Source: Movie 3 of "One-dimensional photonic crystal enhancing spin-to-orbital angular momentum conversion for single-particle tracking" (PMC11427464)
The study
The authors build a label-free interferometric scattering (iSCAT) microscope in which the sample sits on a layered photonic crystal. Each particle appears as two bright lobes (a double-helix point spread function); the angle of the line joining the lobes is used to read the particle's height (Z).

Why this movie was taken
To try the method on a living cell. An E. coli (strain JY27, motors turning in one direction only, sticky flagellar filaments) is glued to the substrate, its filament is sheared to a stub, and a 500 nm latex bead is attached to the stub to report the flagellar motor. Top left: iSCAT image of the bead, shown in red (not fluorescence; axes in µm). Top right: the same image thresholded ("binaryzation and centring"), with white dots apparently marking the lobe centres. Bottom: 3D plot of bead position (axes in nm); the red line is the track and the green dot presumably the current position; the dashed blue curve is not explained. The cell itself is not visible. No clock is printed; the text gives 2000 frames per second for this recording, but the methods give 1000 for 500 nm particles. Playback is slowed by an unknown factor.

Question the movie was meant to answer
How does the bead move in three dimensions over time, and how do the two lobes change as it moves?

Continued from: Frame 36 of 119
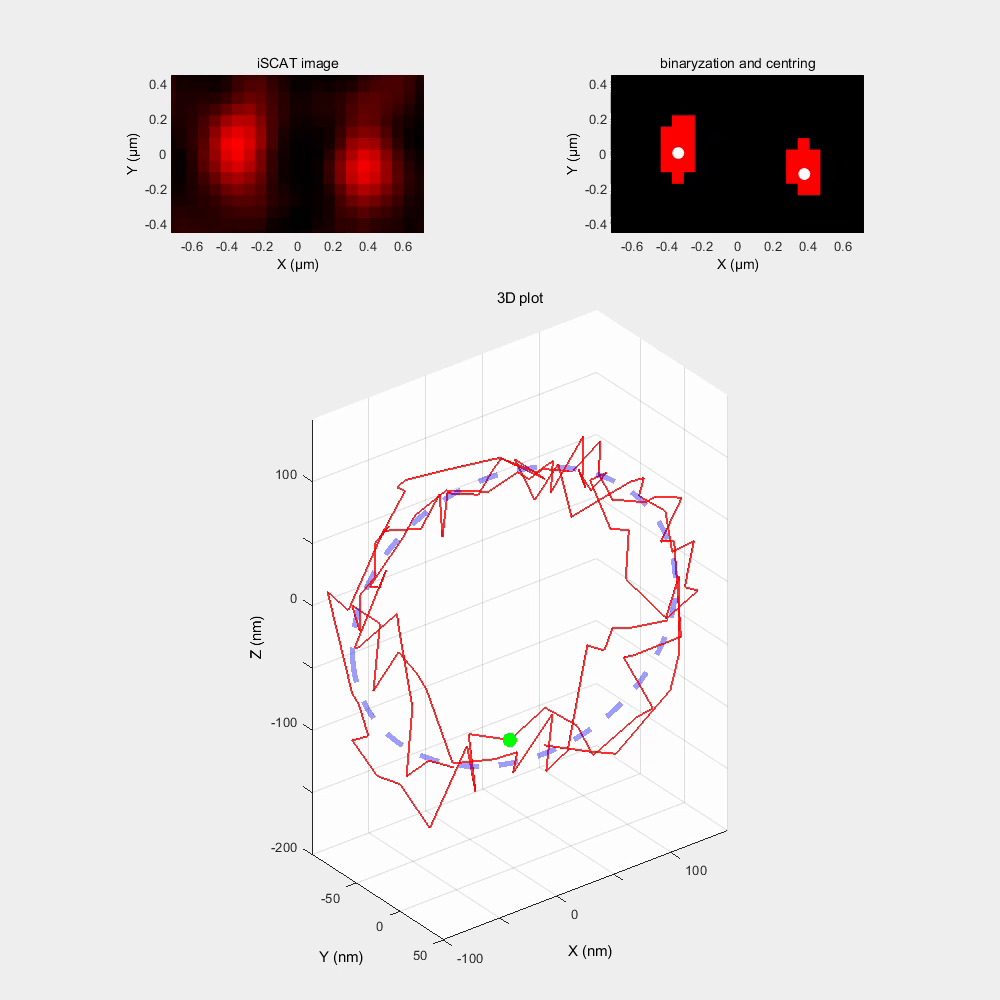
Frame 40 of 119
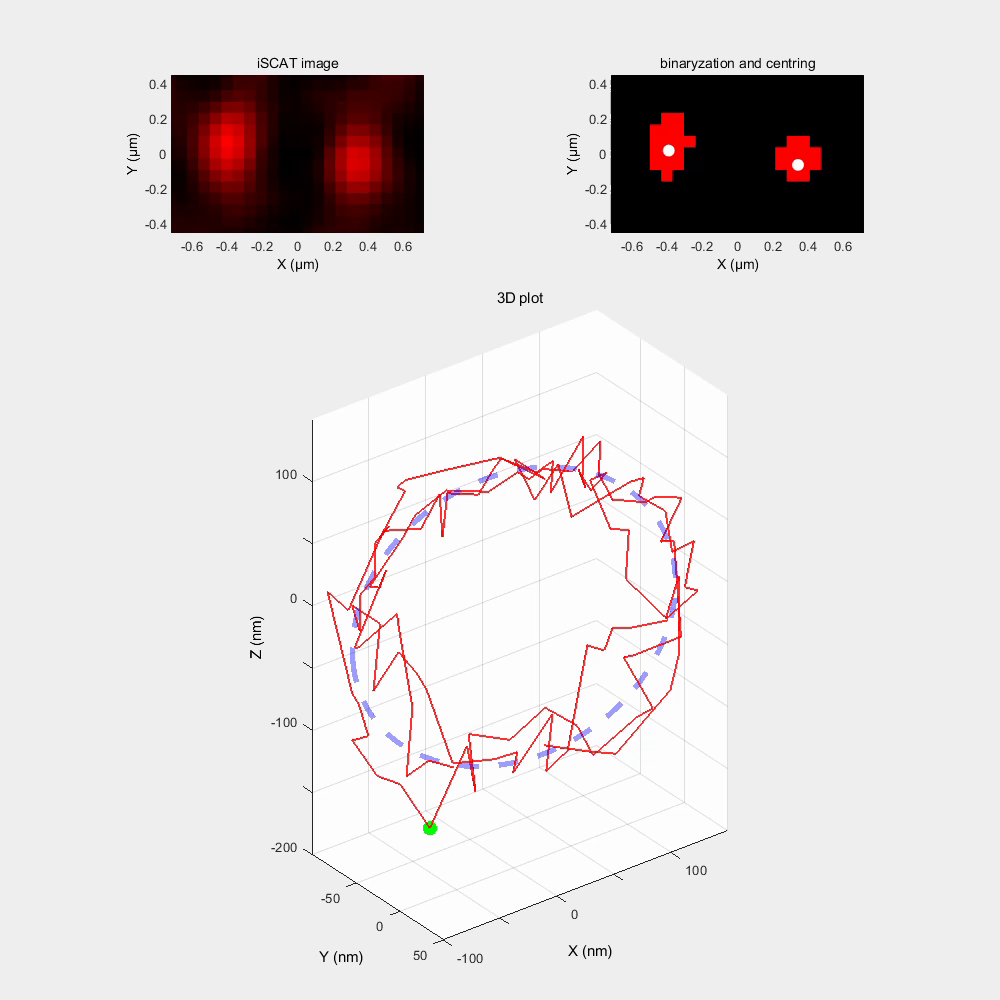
The motor takes the bead past the bottom of its orbit toward the flank where the climb began, close to one full revolution by the running estimates. The lobe midpoint moves another 45 nm along X and 25–30 nm along Y, in the same directions as before.

Much of the plotted displacement is radial. The bead first slides sideways, then drops, rebounds and plunges to the lowest point of the whole track, 50–60 nm outside the ring, as the thresholded angle goes through about 8°, 9° and 6°. The raw lobes show a weaker version: the lobe line goes through about 8°, 8.6° and 8°, and the bead ends about 30 nm outside the ring. Roughly half of the plunge is therefore a thresholding error. The remaining outward shift is probably hook flexing or Brownian motion.

The bead gains only about a twentieth of a turn, slower than average. With scatter this large, that does not show stator loss or surface drag.

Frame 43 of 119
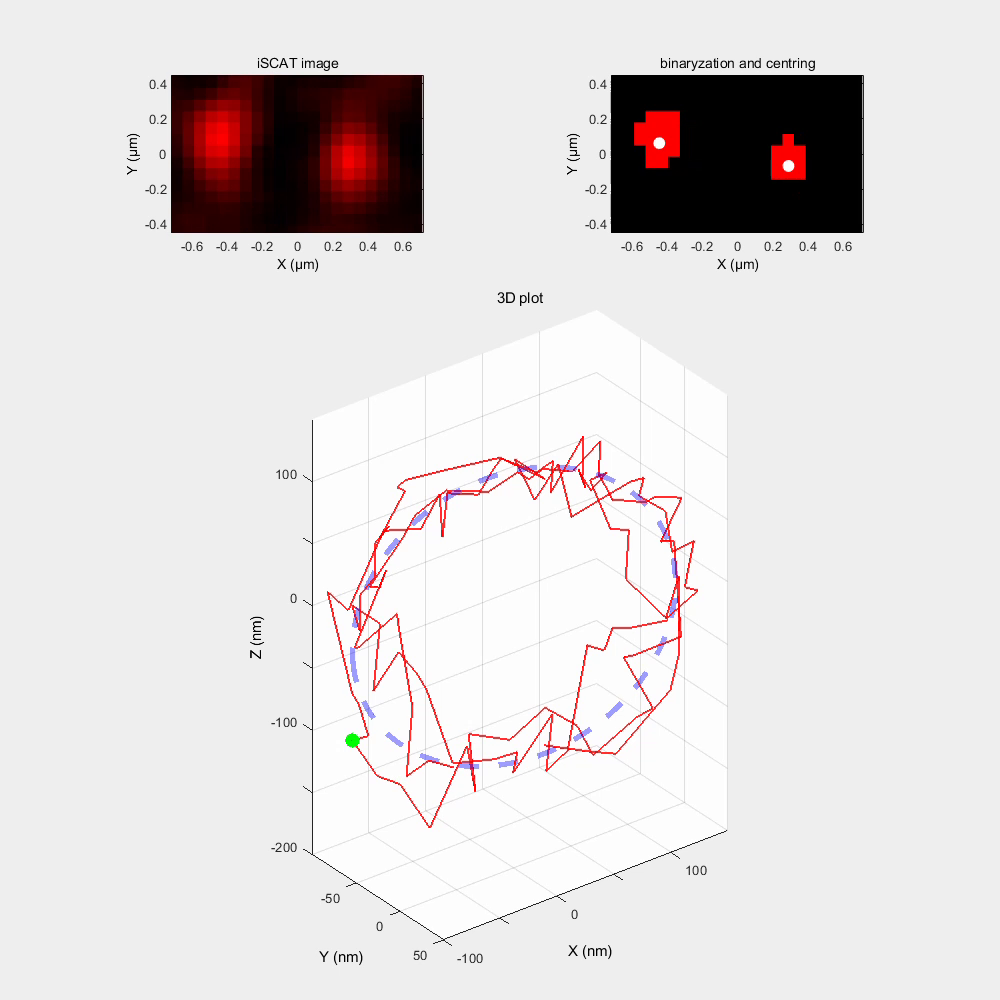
The motor lifts the bead back up the flank where its first climb began, still turning the same way and now into a second lap, a little over one revolution by the running estimates. The bead gains about 80 nm of height on the plot, but only about 45 nm judged from the raw lobes, whose line steepens from about 8° to 10°. The lobe midpoint shifts 45–55 nm along X and about 20–25 nm along Y, and the lobes move slightly farther apart.

The plotted recovery from the low plunge is exaggerated, because the plunge itself was. In the raw lobes the bead stays about 20–30 nm outside the ring throughout, so the outward shift lasts several frames instead of vanishing at once. On the first lap the bead cut inside the curve on this flank, so hook flexing or bead wobble probably differs from lap to lap.

Progress is about a thirteenth to a tenth of a turn, close to average, so the slow previous stretch gives no evidence of weaker stator drive.

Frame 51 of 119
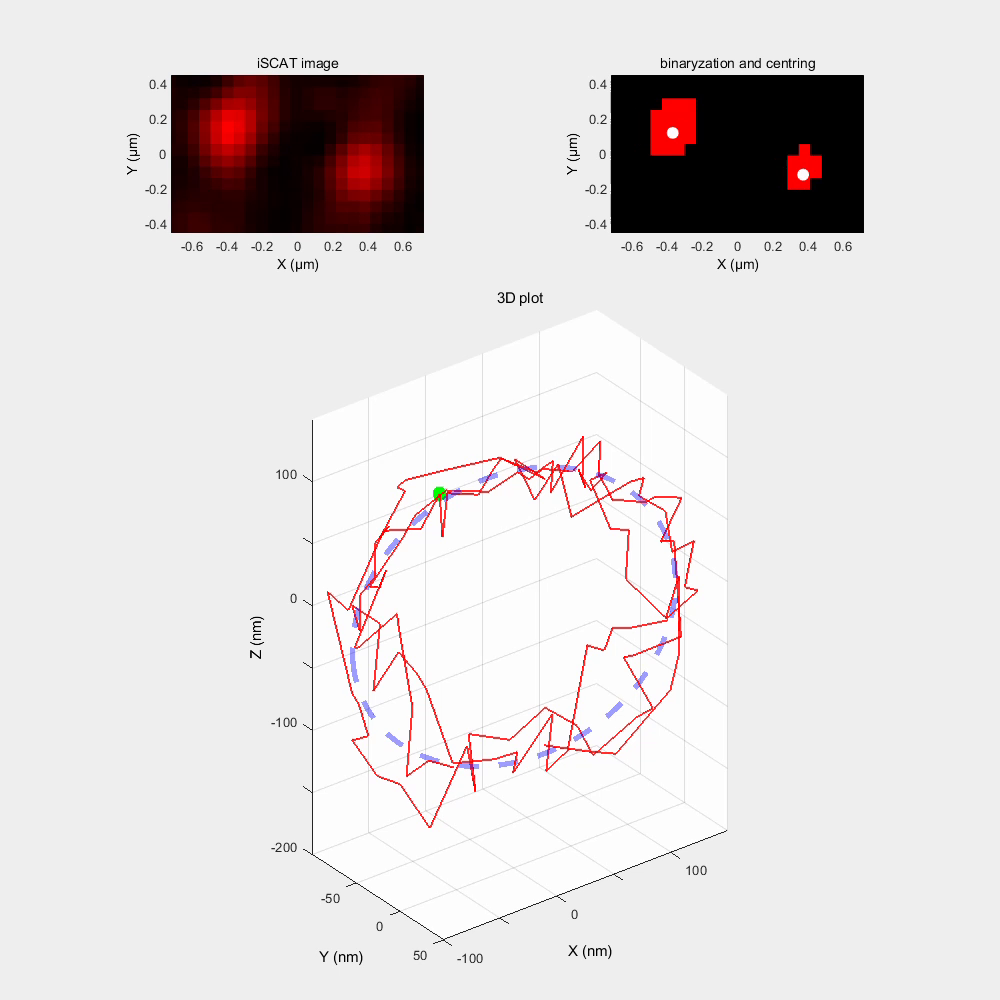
The motor lifts the bead through about a quarter turn, up the flank and onto the shoulder just before the crest, turning the same way as on the first lap. The bead gains roughly 165 nm as the lobe line steepens from about 10° to 17.5°. The lobe midpoint hardly moves along X at first, then shifts about 65–80 nm, mostly over the last few steps. Rising first and then moving sideways is what a steep orbit predicts on this flank.

The bead edges slightly inward, climbs close to the dashed curve, leaps upward, slips back a little, then climbs again. The plot makes the leap about 80 nm and the bead ends it about 20 nm outside the ring, but the raw lobe line steepens by only 2° there, about 45 nm, and the slip is half a degree. Hook flexing, Brownian motion or localization error is therefore likelier than a motor reversal.

The bead reached a similar shoulder position and angle about 37 movie frames earlier. If each is one camera frame, that lap implies about 27 turns per second at 1000 frames per second, or 54 at 2000, supporting the earlier estimate and fairly steady stator drive.

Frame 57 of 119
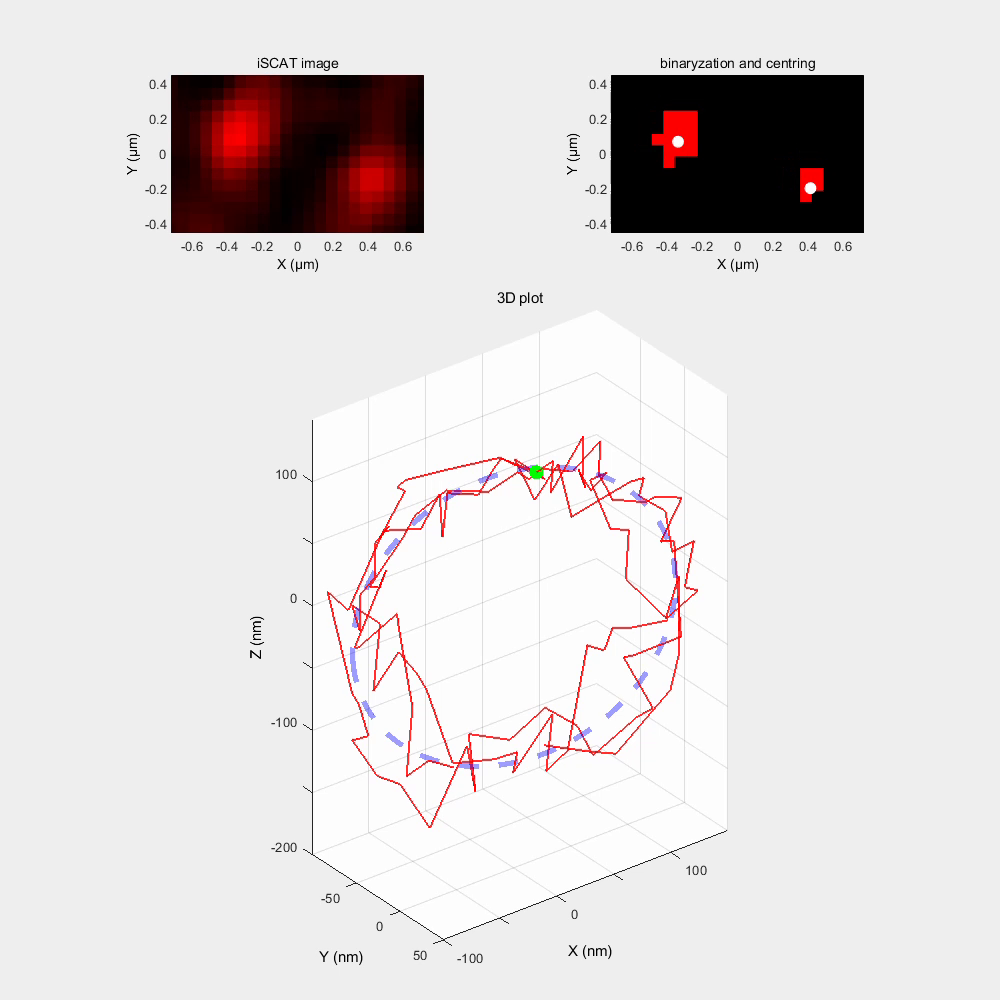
The motor carries the bead from the shoulder onto the crest a second time, still turning the same way. The lobe midpoint shifts about 35–50 nm along X and 50–60 nm along Y, while the bead gains roughly 30–50 nm of height and the lobe line steepens from about 17.5° to 19.5°, close to its first-lap crest value. That agreement supports lobe angle as a repeatable height readout.

On the plot the bead first dips for one frame and returns almost exactly. The raw lobe line stays level there (17.4° to 17.3°), so the dip in height is a thresholding error, not a motor reversal. In the raw lobes the bead runs about 25 nm inside the ring before and during the dip, then returns to it. It then moves sideways and climbs. The last step looks like a descent in the plot, but the lobe angle does not fall; the bead mainly moves along Y, which this view projects downward.

Progress is about a tenth to a ninth of a turn, somewhat below average. Matching crest positions gives a lap of about 39 movie frames, against 37 at the shoulder, a difference too small to imply a change in stator drive.

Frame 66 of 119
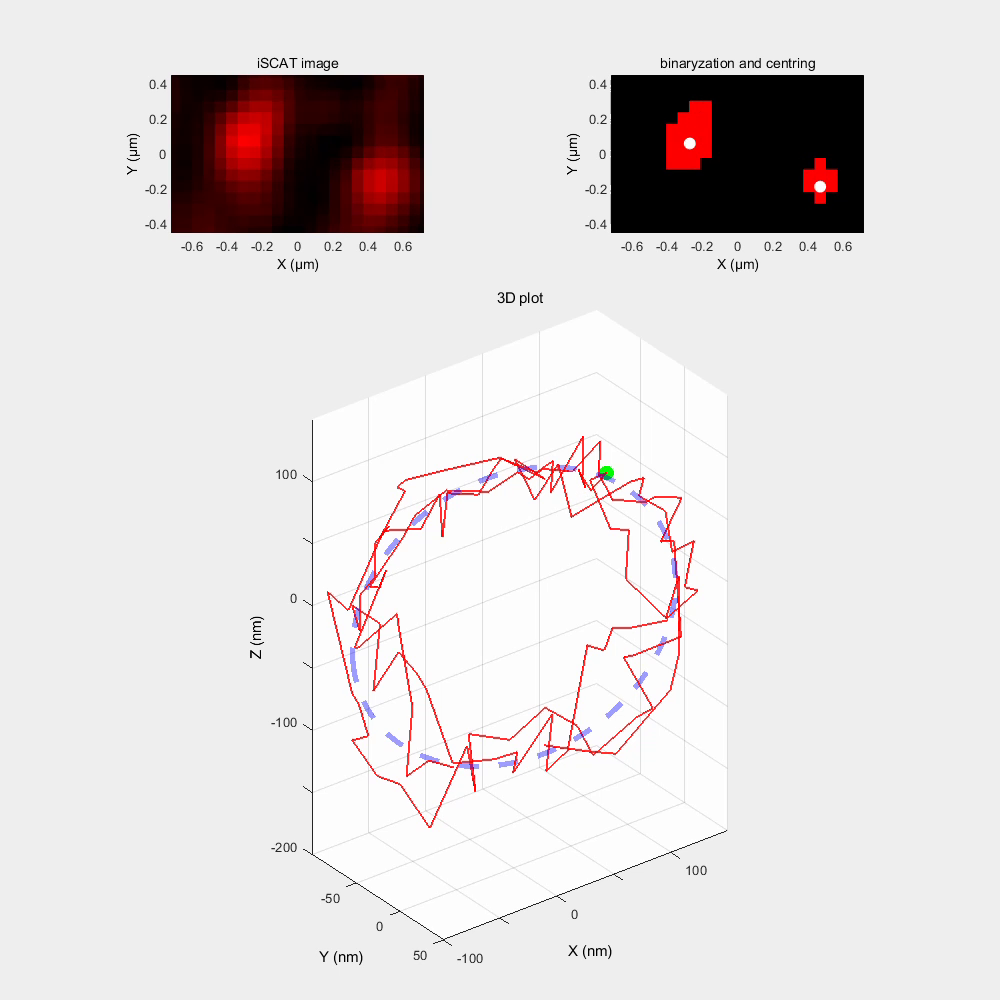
The motor carries the bead over the crest and starts it down the far side, same direction, but more slowly than in any comparably long stretch. The lobe midpoint moves about 55–60 nm along X and up to 15 nm along Y, while height falls roughly 20–30 nm and the lobe line eases from about 19.5° to 18°. That is only about a twelfth of a turn, when the average pace predicts nearly a quarter. Every image differs from the one before, so the slowing is not made by repeated frames.

On the plot the bead dips inward, leaps outward as the thresholded angle rises about 2°, drops back, then barely creeps before a final step. The raw lobe line stays near 20° through the dip and leap, then flattens slowly. The leap is therefore a thresholding error. The similar first-lap leap near this place was one too, so a position-dependent thresholding bias could make both.

The slow advance survives in the raw lobes, so it belongs to the bead or to the height readout itself. Drag or hook strain may vary around the orbit, or thermal motion may have held the bead back. Stator loss would need the slowing to persist.

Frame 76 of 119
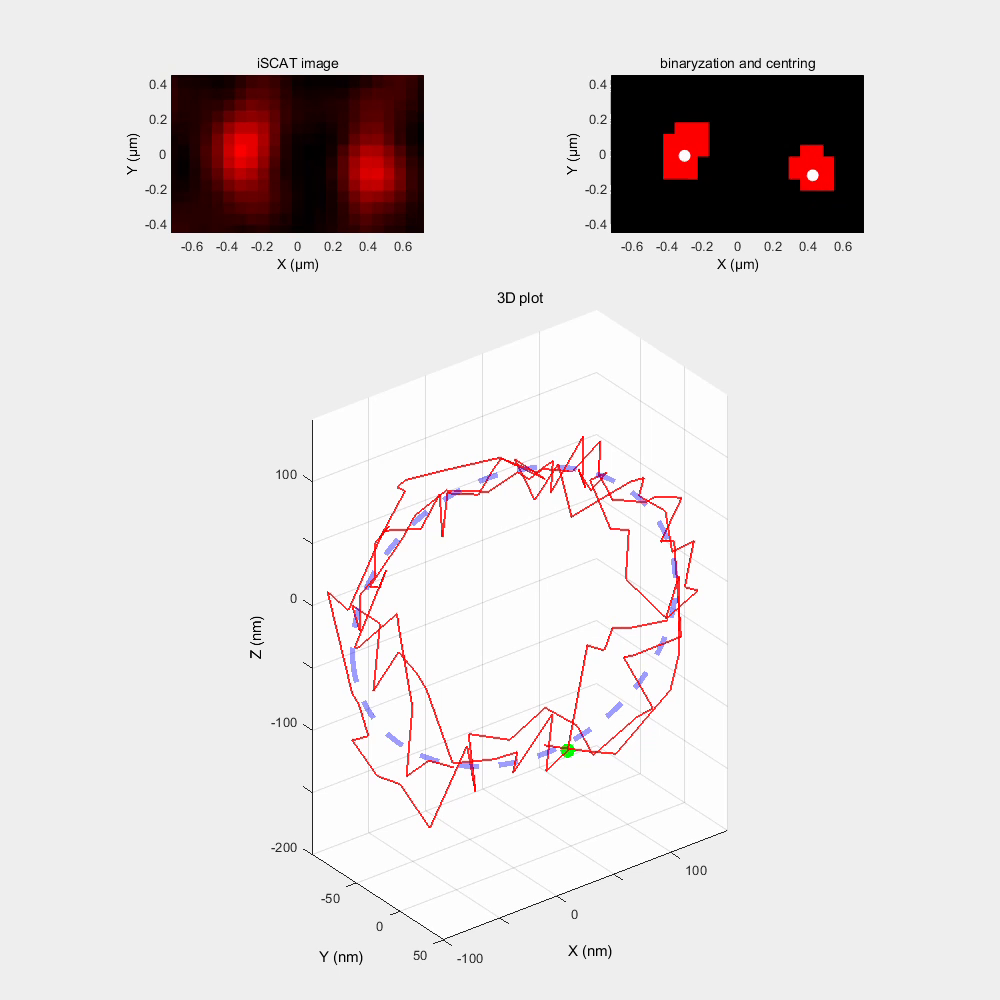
The motor drives the bead down the far flank and nearly to the bottom of its second lap, still in the same direction. The bead falls about 190–215 nm as the lobe line flattens from about 18° to 9°, while the lobe midpoint moves only about 35–40 nm along X overall. This makes the net motion mainly vertical, as expected here.

The descent comes in drops and holds. At mid-height the bead swings some 50–55 nm inside the dashed curve over several frames with little angle change (about 13° to 12°), then plunges back toward it. The inward swing is therefore mostly lateral. The raw lobes show it as clearly as the thresholded ones, so it is probably real bead displacement, for which hook flexing driven by Brownian motion is a likely cause. In other E. coli bead assays, radial bead fluctuations report hook bending (PMC9133114). Lap one also cut inward on this flank, though only by about 20–30 nm, so a phase-dependent wobble is possible too.

The bead covers about 0.35 turn, against roughly a quarter expected, recovering most of the ground lost past the crest. The slowing didn't persist, which argues against stator loss.

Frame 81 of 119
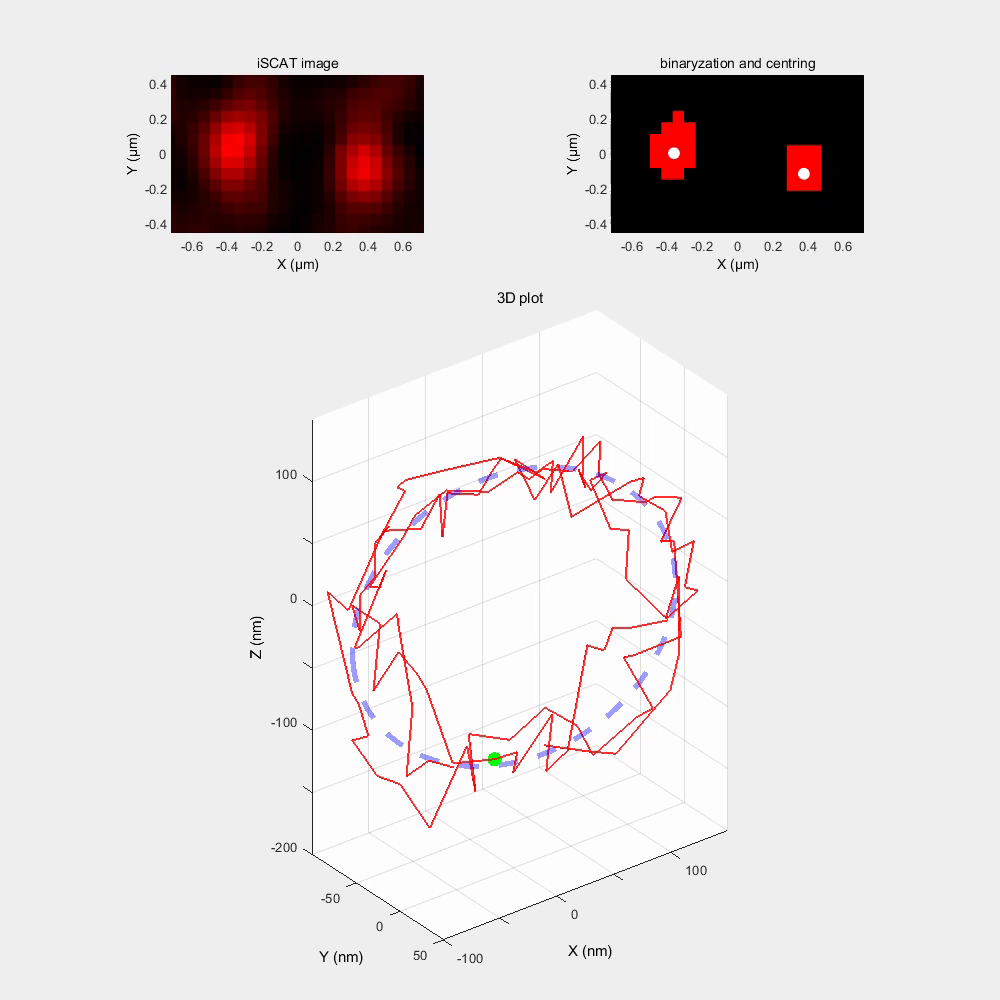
The motor carries the bead through the bottom of its second lap in the same direction, so sideways travel again replaces descent. The lobe midpoint shifts about 50 nm along X and roughly 10–20 nm along Y, while net height barely changes (lobe line about 9° at both ends).

The bead dips outward, jumps roughly 25 nm inside the dashed curve for one frame, drops part-way back, then settles close to it. The raw lobe line follows the jump (8.4° to 10°, or about 35 nm), so it is in the optical signal and not only in the thresholded outlines. The inward excursion near the bottom of lap one was absent from the raw lobes, so the two do not form a repeating pattern; hook flexing and Brownian motion are the likelier causes here.

Progress is about a thirteenth of a turn, below average. By the running estimates, this lap took about 43–44 movie frames, against 37–39 before. One longer lap is still weak evidence for stator loss.

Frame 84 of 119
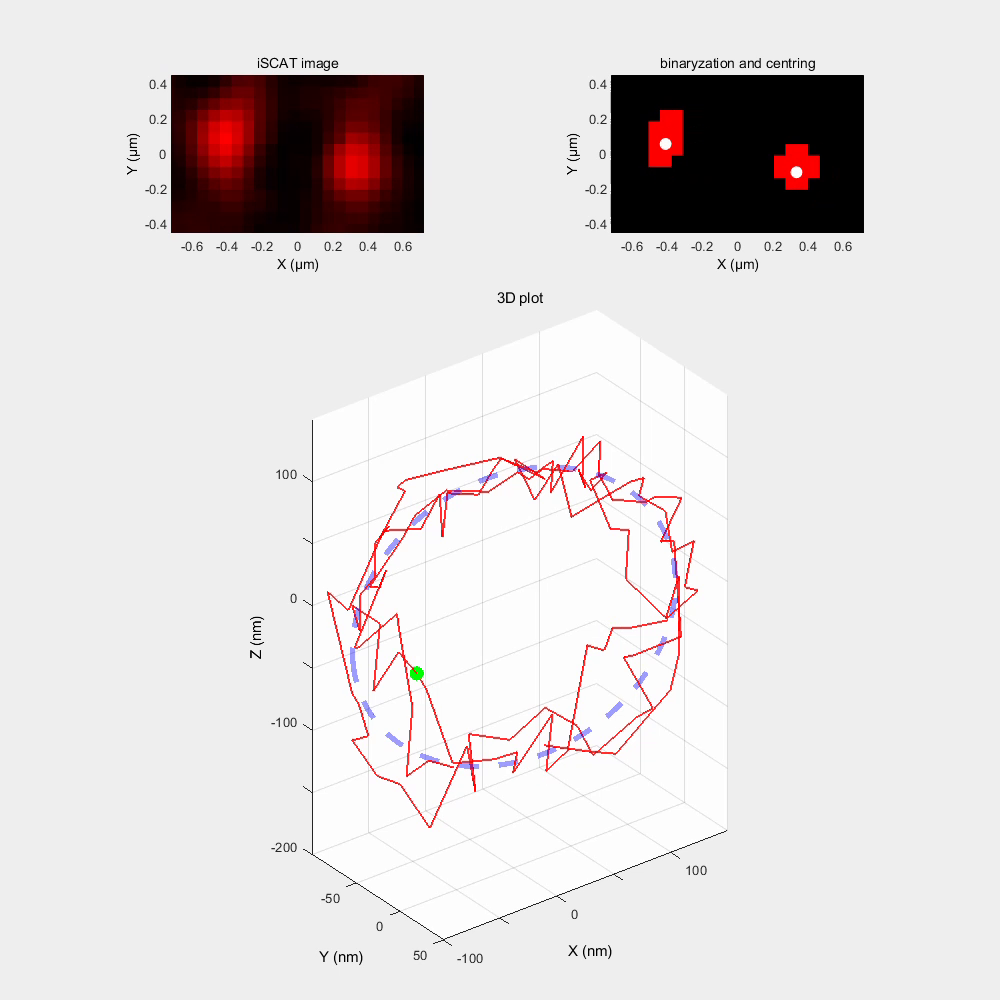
The motor lifts the bead off the bottom and starts it up the near flank for a third time, still in the same direction. The bead gains about 70 nm of height on the plot, or 45 nm judged from the raw lobes, while its lobe midpoint moves roughly 45–50 nm along X and 30–35 nm along Y. The first step is almost purely sideways, with the lobe line near 9°. The bead then climbs as the line steepens to about 11.5–12°.

The bead ends about 20 nm inside the ring in the raw lobes and some 35 nm inside on the plot, so thresholding exaggerates the inward cut. It also cut inside here on the first pass but ran outside on the second, so a strictly phase-locked wobble cannot explain this flank; hook flexing or Brownian motion must probably contribute.

Progress is about an eighth to a seventh of a turn, well above average. The bead passed similar orbit angles about 38–42 movie frames ago, which further weakens stator loss as the cause of the longer lap.

